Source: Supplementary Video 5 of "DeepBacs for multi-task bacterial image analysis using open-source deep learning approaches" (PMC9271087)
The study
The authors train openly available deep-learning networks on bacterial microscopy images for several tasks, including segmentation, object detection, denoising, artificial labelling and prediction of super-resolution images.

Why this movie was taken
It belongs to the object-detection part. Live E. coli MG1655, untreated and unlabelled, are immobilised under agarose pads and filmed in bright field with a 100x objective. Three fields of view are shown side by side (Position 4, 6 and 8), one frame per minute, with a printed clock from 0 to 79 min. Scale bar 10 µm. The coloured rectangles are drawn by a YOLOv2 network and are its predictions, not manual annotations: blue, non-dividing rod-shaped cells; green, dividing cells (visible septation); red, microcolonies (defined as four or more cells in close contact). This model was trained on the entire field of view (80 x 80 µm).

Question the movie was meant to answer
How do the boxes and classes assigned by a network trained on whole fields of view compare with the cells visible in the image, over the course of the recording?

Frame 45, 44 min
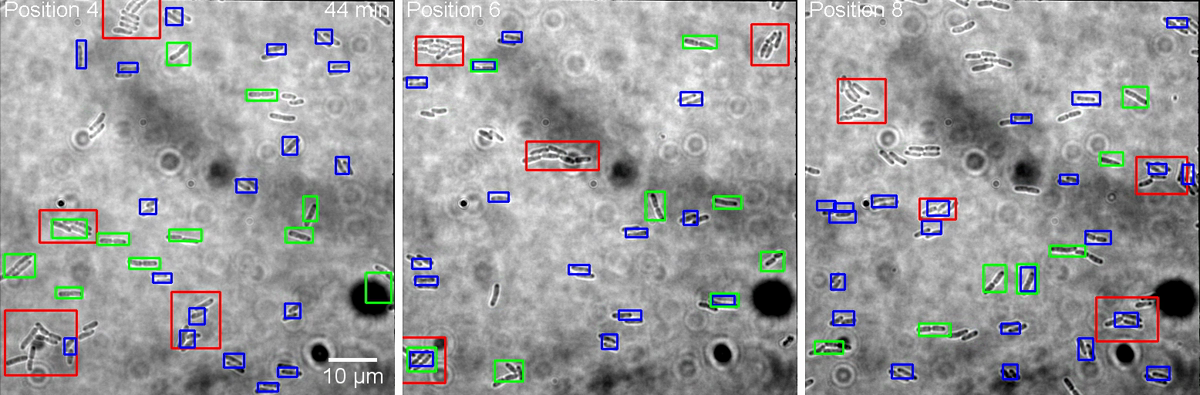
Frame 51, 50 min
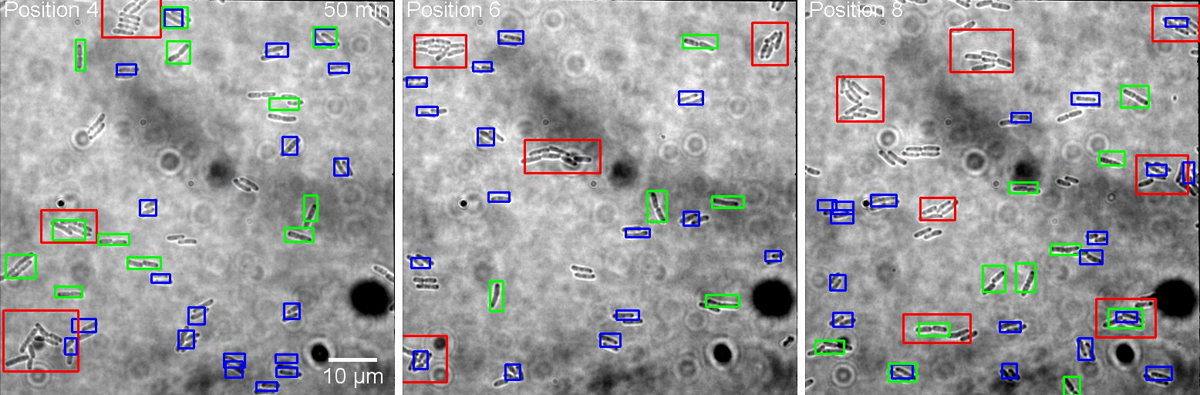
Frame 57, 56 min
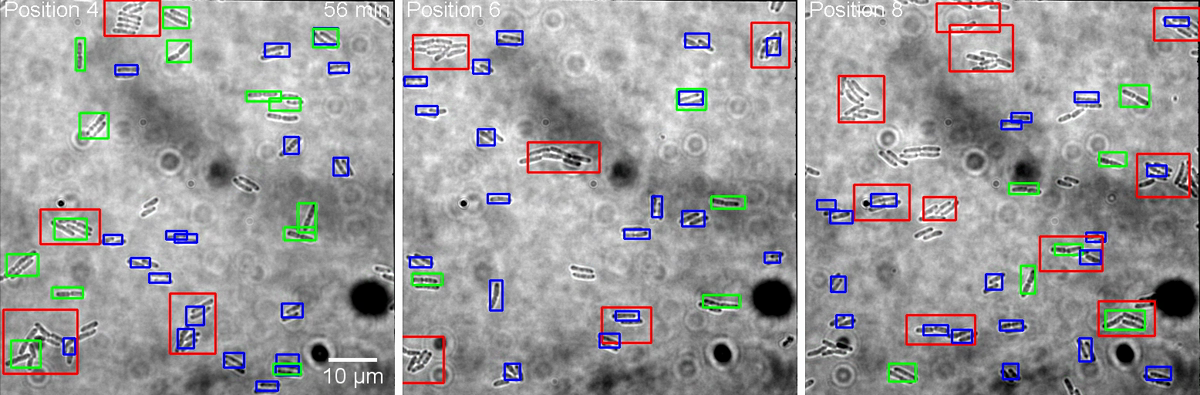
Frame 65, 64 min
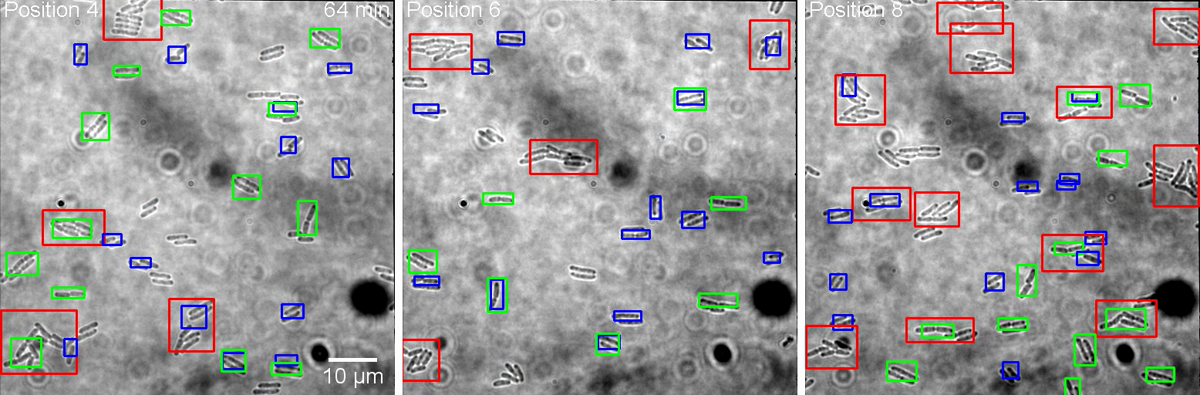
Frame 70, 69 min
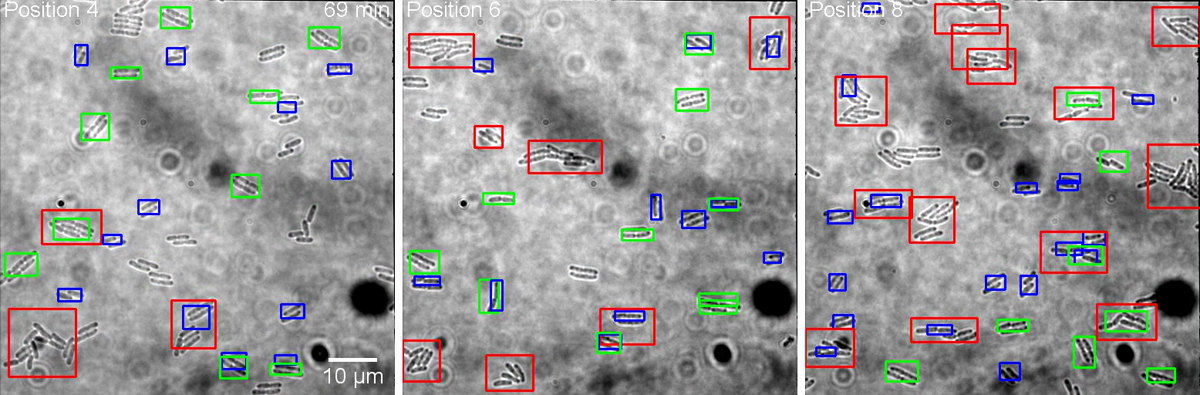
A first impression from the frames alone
Sisters slip past each other faster than growth seems to allow, and the outer poles appear to move inward. Seen: the left rod is still aligned end to end at 50 min and is a short overlapping pair by 54 min. The right rod is bent but end to end at 64 min and overlaps by 67 min. In both, the pole-to-pole span of the pair looks clearly shorter after the slip. Inference: at a doubling time near one hour, a rod gains only a few percent in 3 min, so growth alone seems too small to make this overlap. Buckling between pinned old poles would keep the outer poles fixed, whereas inward-moving poles suggest release of stored bending stress or lateral attraction (capillary or pad pressure, flank adhesion) once the junction fails. This weakens the notes' reading that growth itself brings sisters flank to flank.

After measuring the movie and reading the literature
Newborn sister bacteria pull inward as they slip
In 13 of 14 sister pairs of E. coli measured under an agarose pad, the two far ends moved towards each other as the sisters slipped from end-to-end to overlapping, which elongation between fixed far ends cannot do; the cause was not tested.

What causes the movement was not tested: there is one condition, one frame a minute, and no pad or adhesin variant. What can be settled is where the cell ends go.

When E. coli divides under agarose, the sisters often change from an end-to-end chain to an overlapping pair. The first reader saw two pairs do this quickly, with their outer ends seemingly moving inward. Both do shorten, by about 7%, and a neighbouring pair did not shift enough to explain it. Drawn boxes cover parts of the tips, so these two pairs alone are weak evidence.

Supplementary Video 3 shows a box-free field beside its segmentation. I followed 14 sister pairs through a slip. Thirteen lost more than 2% of their span, with a median of 5.6%. The same search away from slips gave losses up to 3.95%; 11 of 14 slips exceed that worst case. Both outer poles moved inward in 13 of 14. In the five pairs whose sisters could be separated before and after, the cells did not shrink and their centres approached by about the span lost. Raw images of three pairs show the same change.

In these pairs, elongation between fixed outer ends cannot be the whole explanation. Several measurements go against the stronger reading that growth is too slow to matter. Only 2 of 14 slips finished within 4 minutes, and the median took 11. Area gain was at least as large as span loss in 11 of 14. One pair hardly shortened. Sisters also rotated by up to about 18 degrees. After the slip, span stayed nearly flat while area kept growing in 14 of 14, so further growth becomes overlap.

I infer that elongation loads the joined pair, and that release of that stress, perhaps helped by attraction, draws the sisters together when the junction yields. Attraction alone is a serious rival, because most slips creep.

The source paper uses the movies for detection and segmentation; the passages, figures and supplementary pages opened do not describe this motion. Sister sliding on agar is long known and has been ascribed to an agar interaction that pulls cells back. The nearest paper reports polar adhesion, buckling and rapid repositioning at one-second resolution; its supplementary plots were not available. What remains is a count and a size for inward pole movement, and the flat span afterwards, in one field of one strain: a new case of a known kind.

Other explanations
(1) Steady lateral attraction (capillary film, pad pressure, flank adhesion) without stored stress: about 35%. For: slow inward creep in most pairs. Against: the abrupt one-frame falls. Not tested.
(2) Growth between fixed outer poles as the whole cause: under 5% for the 13 shortening pairs; still possible for track 6. Growth is substantial during most slips: fractional area gain is at least as large as span loss in 11 of 14, so it probably makes much of the overlap. After the slip, fixed poles with continued growth describe 14 of 14.
(3) Rotation shortening the chord: contributes. Individual sisters turned by about 3-18 degrees in the 5 separable pairs; the centres still approach by about the whole span loss. Turning and translation were not separated for all 14.
(4) Tilt or shrinkage: under 5%; lengths did not shrink in 5 of 5.
(5) Drift, drawn boxes or mask artefact: under 5% for Video 3 as a group. Span does not depend on drift, raw images of 3 pairs agree with the mask. The weakest 3 of 14 losses lie within the worst null window. For the two target pairs alone box occlusion remains a real uncertainty.

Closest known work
Nearest: PMC5856753 (opened in passages). Same: wild-type E. coli sisters, old-pole adhesion, elongation towards each other, buckling, 'rapid reciprocal repositioning', imaged each second once the septum is visible. Its supplementary plots and movie were not available, so inward poles may already be plotted there.
PMC2818839 (opened). Same: 95.2% (79/83) of K-12 pairs slide on agar; the agar interaction is said to be strong enough to 'pull back' divided cells. No span against time in the parts read.
PMC3498271 (opened in passages). Same: sliding to a four-cell array, simulation with substrate retraction. No outer-pole tracking in the parts read.
Left as new: the measured inward pole movement (13 of 14) and nearly flat span afterwards (14 of 14), in one strain and condition.

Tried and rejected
Two-capsule fits collapsed because boxes mask the poles. Masked template tracking failed for one left pole and the right pair. Blemishes sit at the same place in all positions, so they are no drift reference. Video 6 crops out most of the target pairs. One script crashed on missing values and was rerun. Of 17 long tracks, one never slipped and two began already split, leaving 14. The first null did not match the peak-minus-minimum search and was replaced by a matched one. The earlier general wording 'within minutes' was narrowed.

